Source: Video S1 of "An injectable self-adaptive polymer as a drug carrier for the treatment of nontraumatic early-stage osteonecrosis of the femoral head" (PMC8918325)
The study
The authors make a glycerin-modified polycaprolactone (GPCL), injectable when gently warmed, to fill the cavity left by core decompression of the femoral head and carry the drug zoledronic acid. They test the material, its effects on cultured cells, and its use in rabbits.

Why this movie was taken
It is part of the in vitro biocompatibility tests. MC3T3-E1 cells (a mouse pre-osteoblast line) were seeded at about 3,000 per well in 96-well plates and, after 8 h, cultured with polymer extract (medium in which the polymer had soaked for 72 h at 37 °C). Three labelled panels, left to right: Control (complete medium without extract), GPCL, and GPCL/PEG (GPCL mixed with polyethylene glycol). Images are greyscale; no fluorescent marker is mentioned. Wells were imaged every 6 h on a Cytation5 live-cell imager; the printed clock runs from 0 to about 90 h. Each panel has a scale bar, but its label is not legible (the related still figure gives 1 mm).

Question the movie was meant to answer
How do cell number, shape and distribution change over about four days in each medium, and do the three conditions differ?

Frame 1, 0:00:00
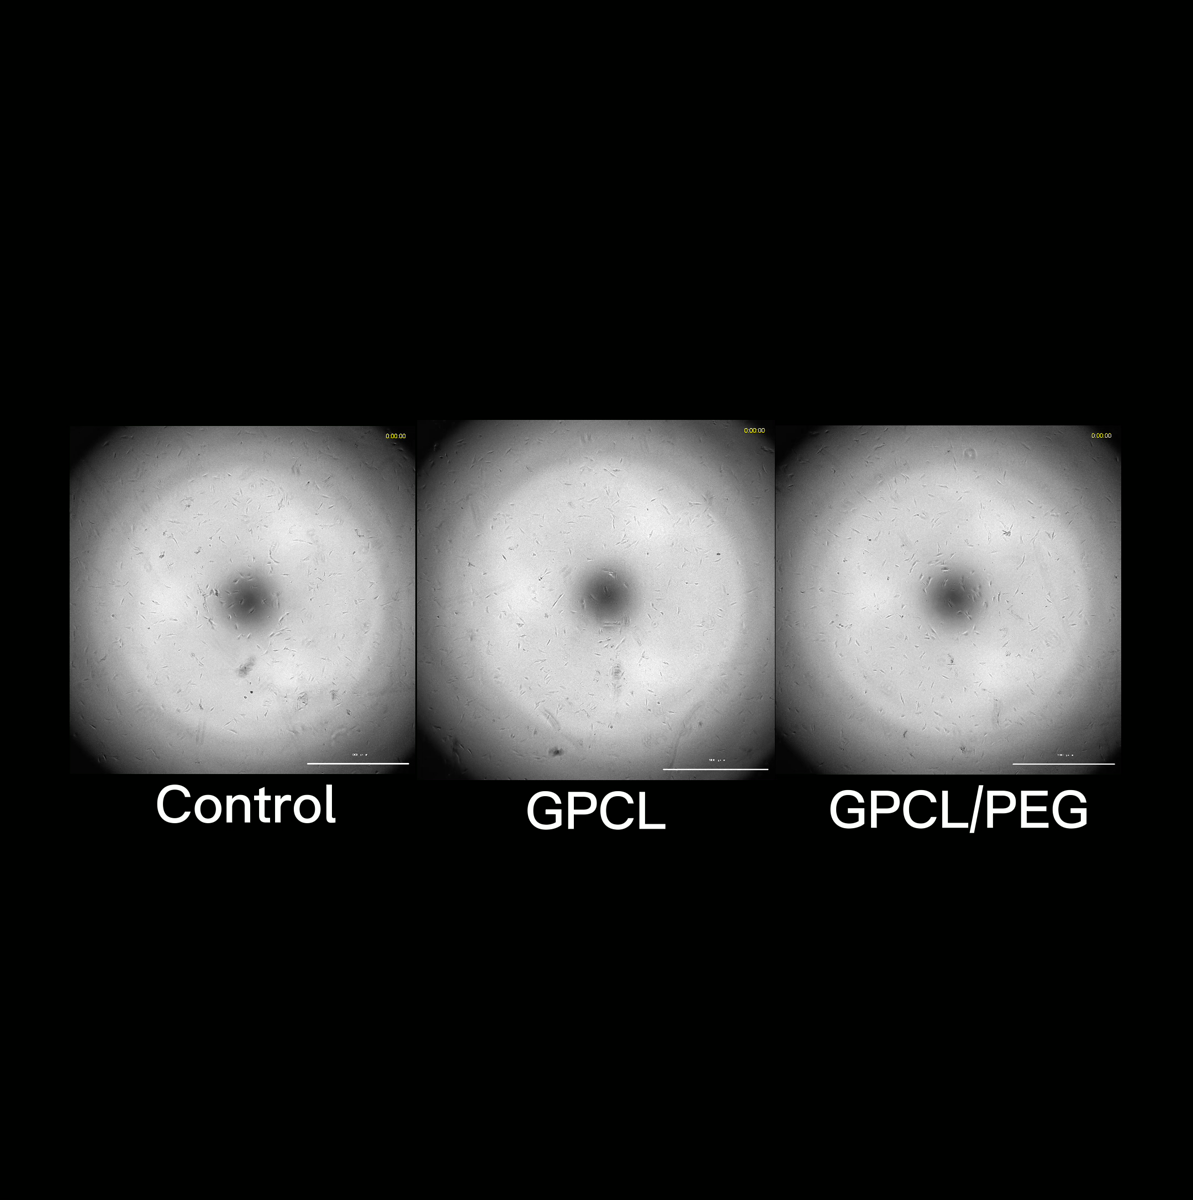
These are MC3T3-E1 cells, mouse pre-osteoblasts committed to the bone lineage but still dividing. They depend on anchorage: integrins grip proteins adsorbed to the plastic, and the actin cytoskeleton pulls against those contacts to spread and polarise the cell. Serum growth factors then drive division until neighbours touch and crowding slows the cycle. In other work, a dense layer of these cells goes on to deposit collagen and, with osteogenic supplements, mineral.

The experiment asks whether anything leaching from the polymer interferes. The cells never touch the solid, so only soluble products, probably glycerol, short polyester fragments or PEG, could act on them. Toxicity should appear as rounding, detachment or stalled growth compared with control.

At time zero, the cells in all three wells have passed the attachment step. Most are already thin spindles pointing in varied directions, as expected 8 h after seeding, and only a few are compact and dark, perhaps still rounded, dividing or dying. They lie mostly singly or in small loose groups with wide bare plastic between them, leaving ample room to proliferate. Density and shape look similar across wells, so the starting points are comparable. The dark centre is optical, not a cell cluster; spindles are visible within it.

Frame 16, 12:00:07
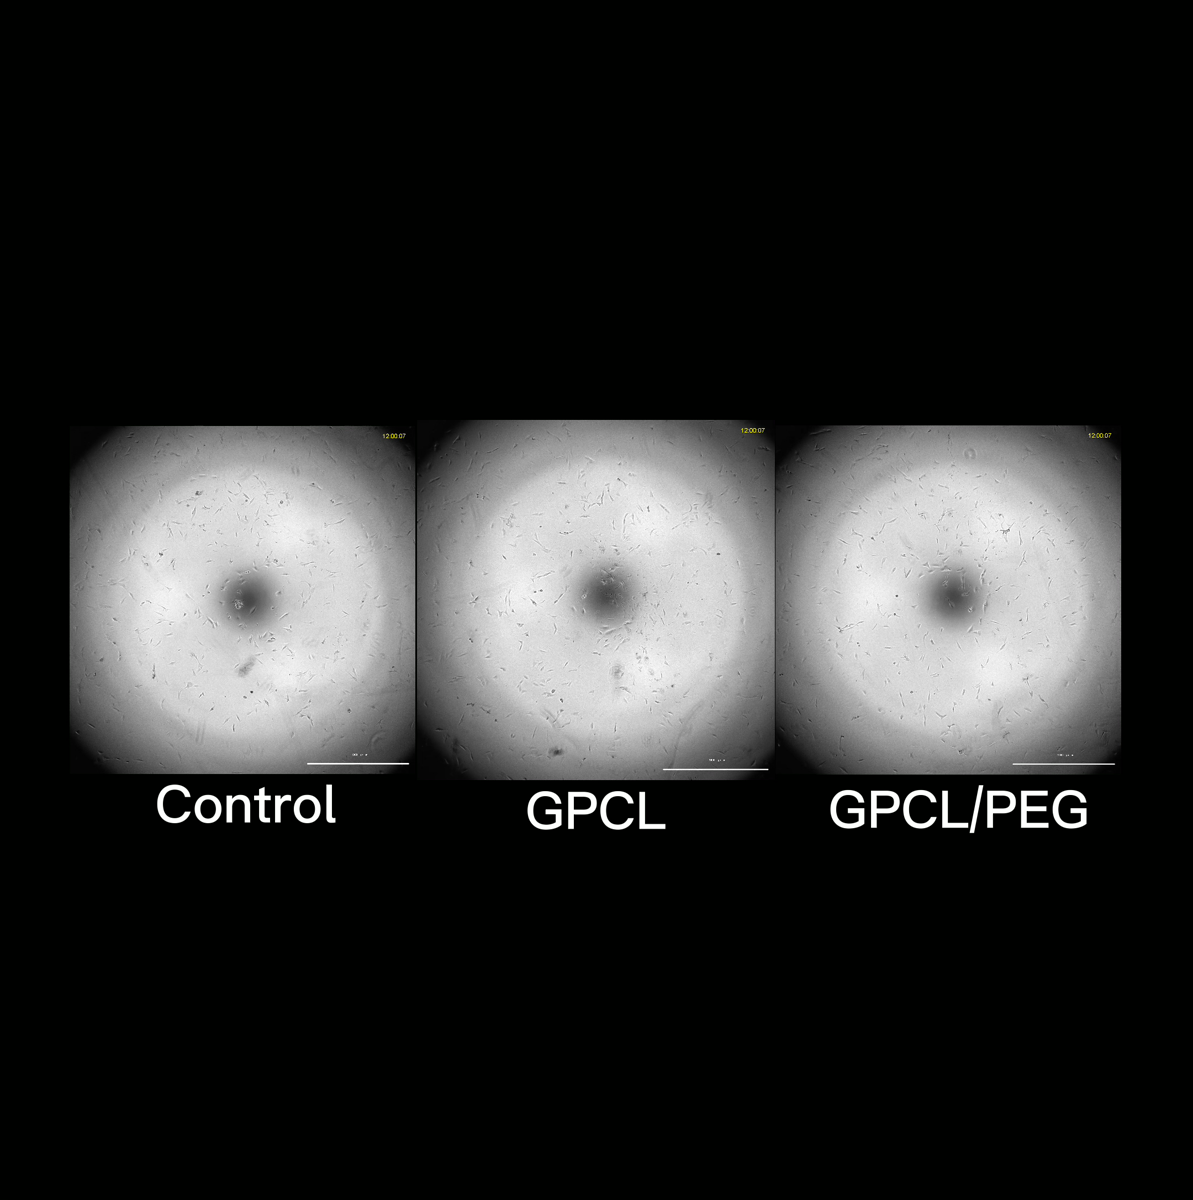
The pre-osteoblasts in all three wells are settling in and beginning to populate the plastic. At 6 h and again at 12 h, many look longer and more sharply outlined than at the start, consistent with continued spreading as actin and focal contacts mature, although focus may add to the contrast. The pattern of cells has also rearranged, most clearly around the well centre in GPCL/PEG, so the cells are probably crawling. With six hours between images, individual paths and divisions cannot be followed.

Cell number seems to rise slightly, with more small loose groups, notably in the upper part of the GPCL well. Early divisions, migration or both could produce these; MC3T3-E1 cells typically take about a day or longer to double, so a small gain is expected.

Neither extract has caused widespread rounding or detachment, which argues against strong acute toxicity. Slower effects on the cell cycle could still emerge.

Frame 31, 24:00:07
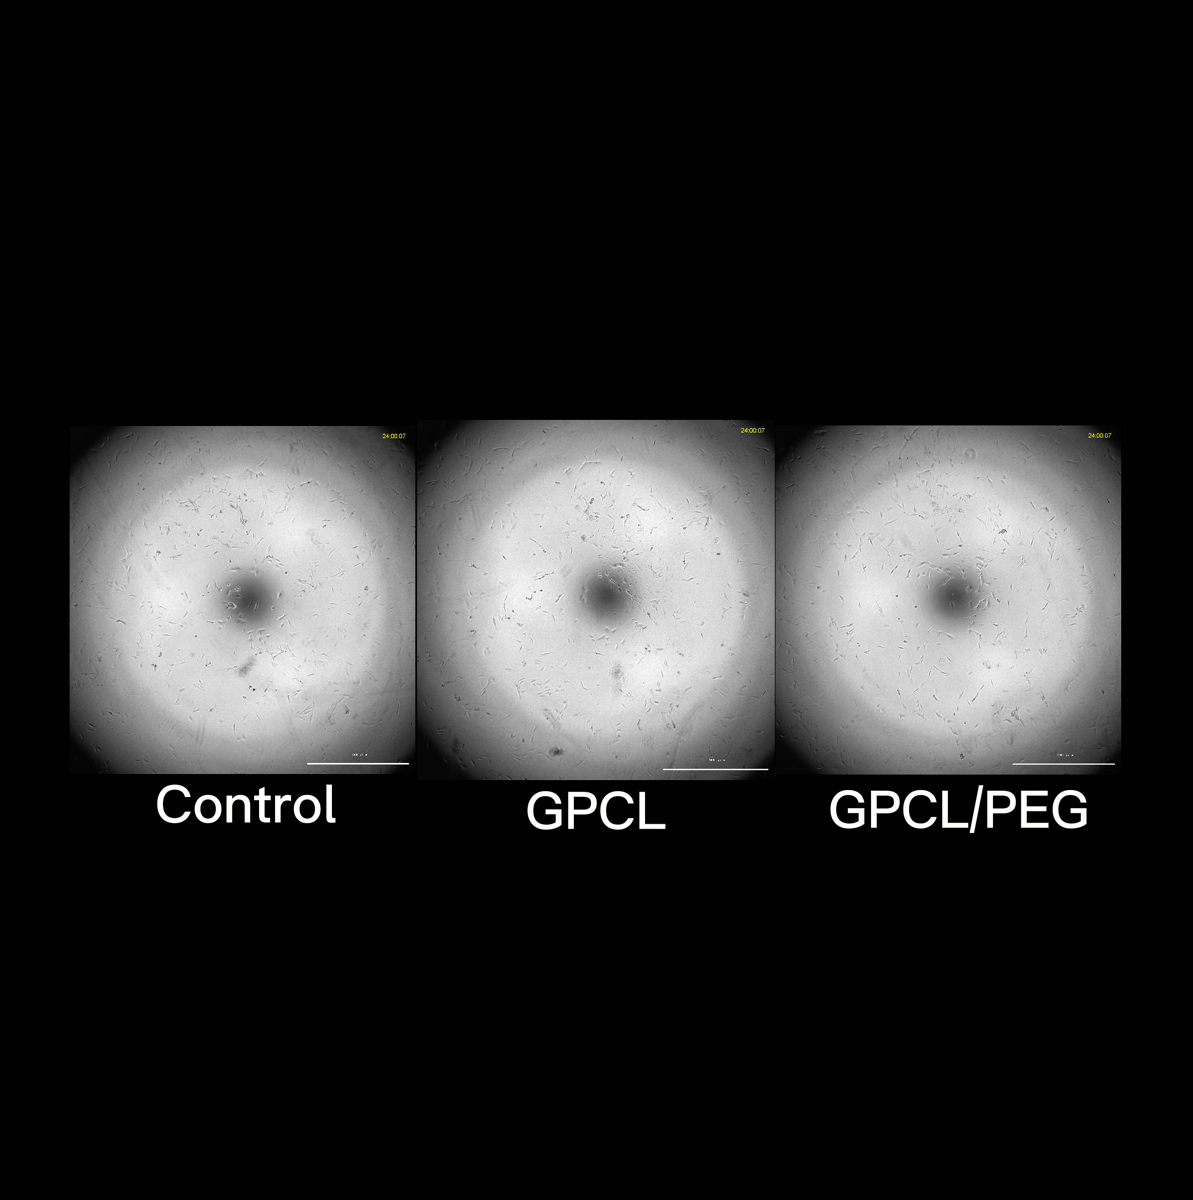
The pre-osteoblasts are still moving and probably dividing slowly, so the populations are becoming patchier rather than filling the wells. In GPCL/PEG, where the change is clearest, loose groups thicken in the upper part of the well and near its lower edge between 12 and 24 h, while much of the plastic between them stays bare. Daughters that remain near each other after division would produce such patches, as would crawling cells that pause on contact; six-hour gaps cannot separate the two. A branched cluster in the same well keeps its arms through 18 h but is compact by 24 h, perhaps because its cells retracted or partly let go.

Control and GPCL also show rearranged spindles and small groups, with at most a modest rise in number. Most cells in all three wells remain elongated and attached, so a full day in extract has not broadly disrupted adhesion. A modest difference in growth rate could not yet be detected.

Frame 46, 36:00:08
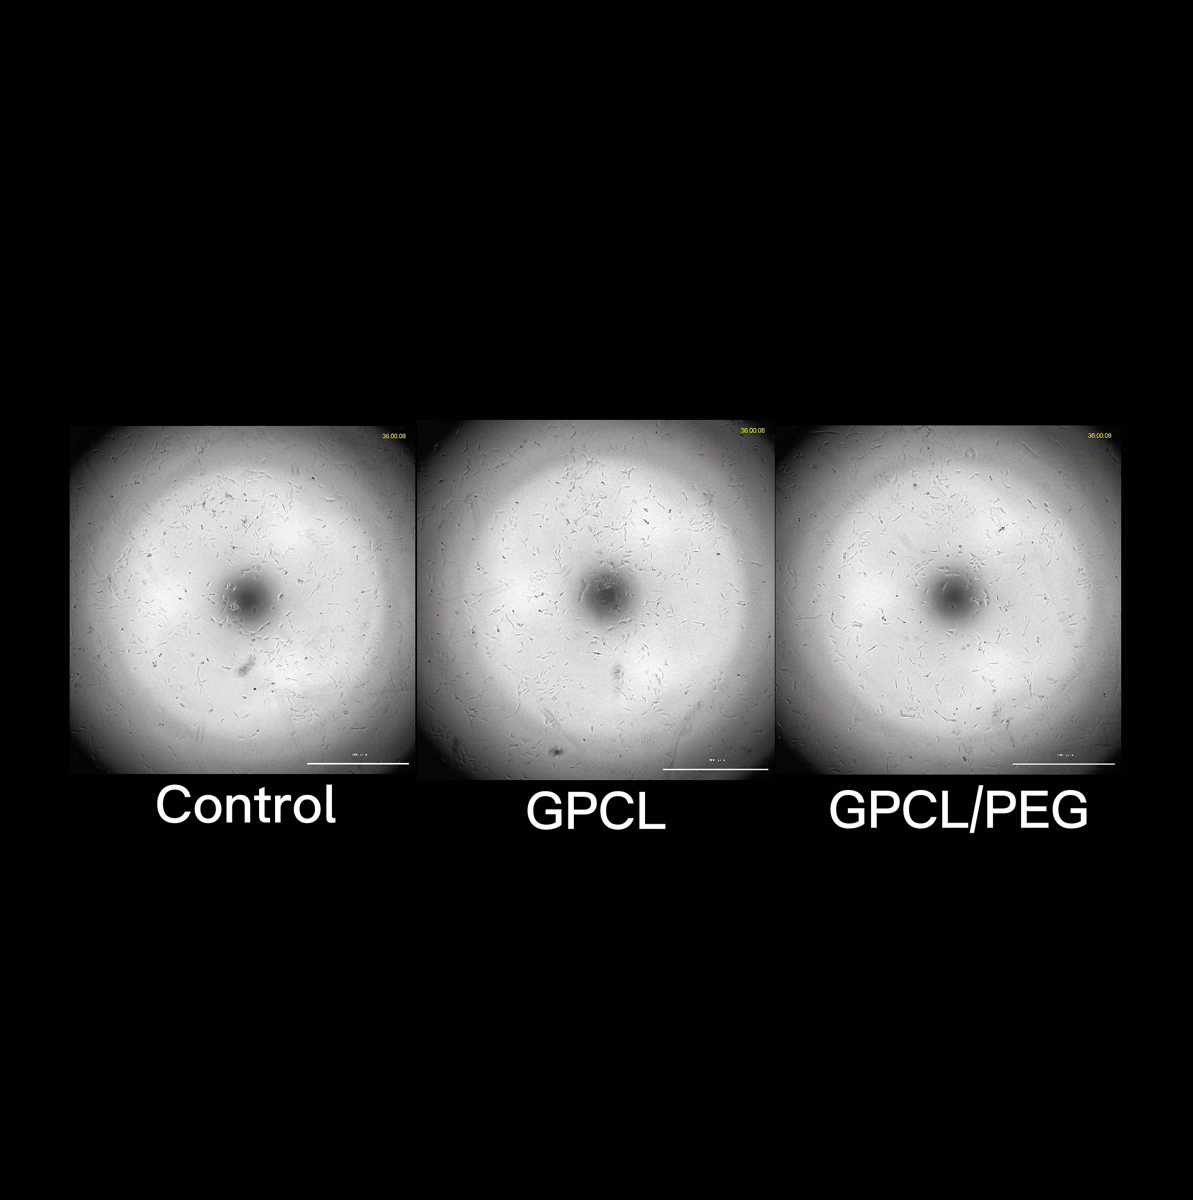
The pre-osteoblasts remain motile and are increasing gradually in all three wells, still far from the crowding that would slow their cycle. Between 24 and 36 h, roughly 15 to 25% more cells can be picked out in each well, and spindles become more numerous in the upper parts of the control and GPCL wells. In GPCL/PEG the groups keep reshuffling: cells around the well centre take up new positions and orientations at each six-hour time point, while the upper patch persists but changes arrangement. Such turnover suggests weak, temporary contacts between crawling cells rather than fixed colonies, with division probably adding cells in the background.

The dark GPCL/PEG cluster stays compact at 30 and 36 h and stays about the same size, while elongated neighbours pass close beside it. That favours cells having pulled in their arms over cells having let go, although material that was never healthy spread cells cannot be excluded.

Elongated, attached cells still dominate in both extracts, so no delayed toxicity is evident, though small differences in growth remain unresolved.

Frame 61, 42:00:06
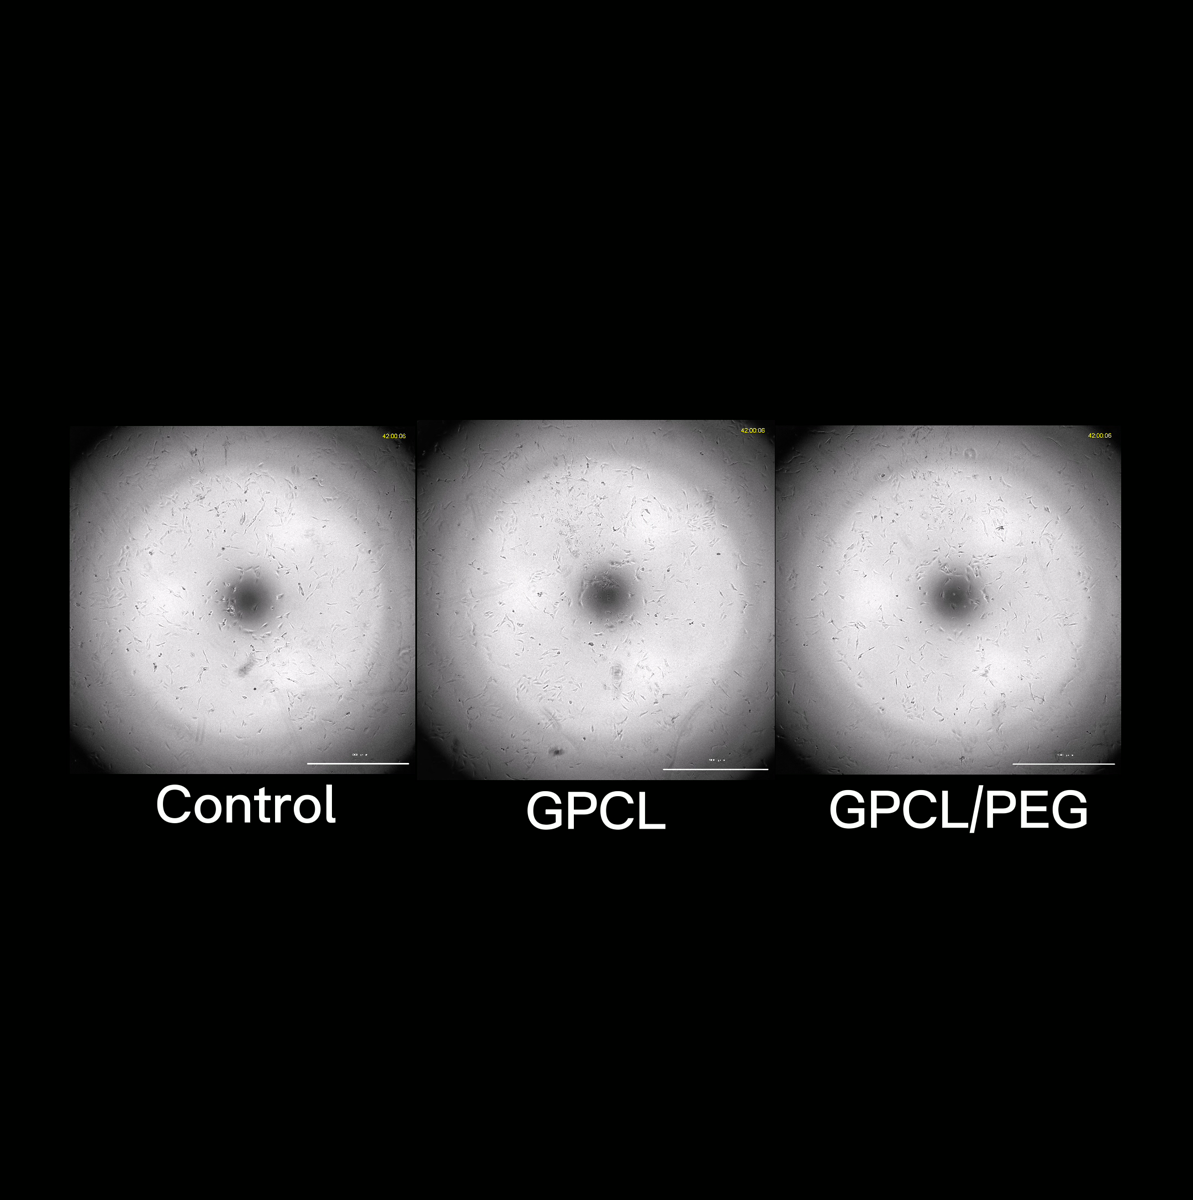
The pre-osteoblasts keep crawling and regrouping, with no clear jump in cell number over these six hours. The GPCL/PEG well shows this best: spindles around the well centre take new positions and more of them now sit along its upper edge, while below and to one side of the centre a loose, branched group appears where only scattered cells lay before. Neighbours probably crawled in and paused on contact; division may have contributed, but one group forming within six hours does not require it. The compact cluster stays put and compact, with curved, elongated cells beside it, so its core seems more stable than the shifting groups around it; it could include poorly spread or dying cells.

Control and GPCL cells also rearrange and remain mostly elongated, with much bare plastic left. Adhesion and motility therefore persist in both extracts, but a growth difference between media still cannot be judged.

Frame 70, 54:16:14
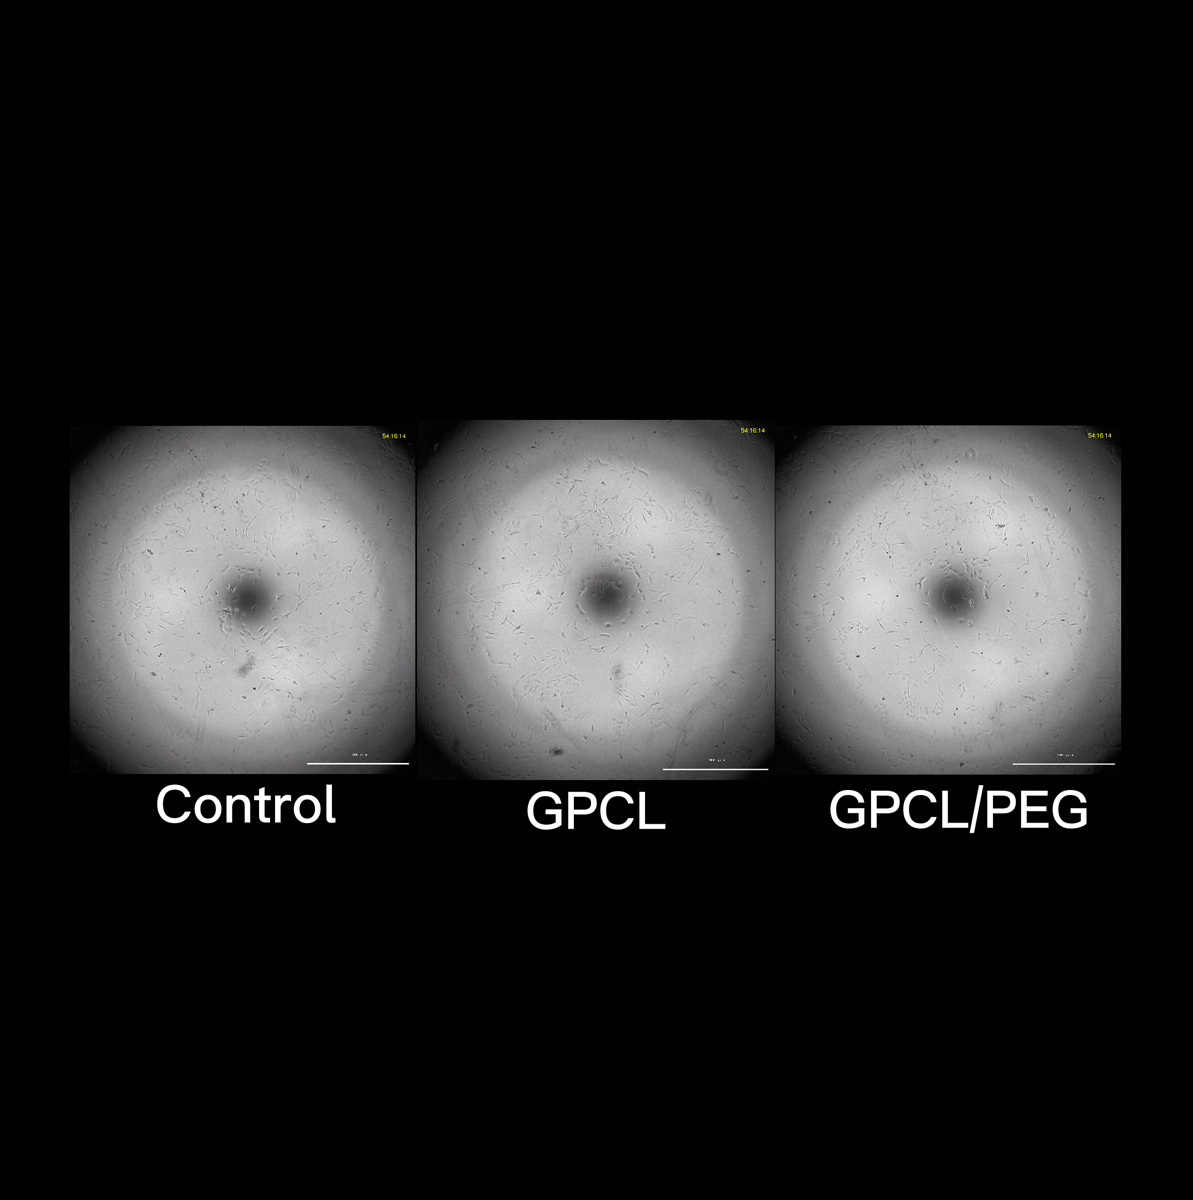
The pre-osteoblasts have lengthened and regrouped over this interval, about 12 h with no image between, and their number has probably risen modestly. Many GPCL cells that were short spindles at 42 h are now long, thin or branched and link end to end. GPCL/PEG cells stretch similarly and control cells much less clearly. They have probably extended processes to explore free plastic or reach neighbours. The gap, with its different illumination, could also mark a disturbance such as a medium change, and dim light makes fine shape harder to judge.

Control cells extend the short row already present above the well centre, and the group beside the centre persists and reaches further down. Local division, or crawling cells pausing beside neighbours, would give this pattern. GPCL cells gather beside and above the centre, and GPCL/PEG cells toward the lower edge. The dark GPCL/PEG cluster stays in place but stretches out again, while the branched group seen at 42 h is no longer distinct, as expected of a temporary contact.

Elongated cells and bare plastic remain in every well, so neither extract shows delayed mass detachment, and crowding is still unlikely to limit division.

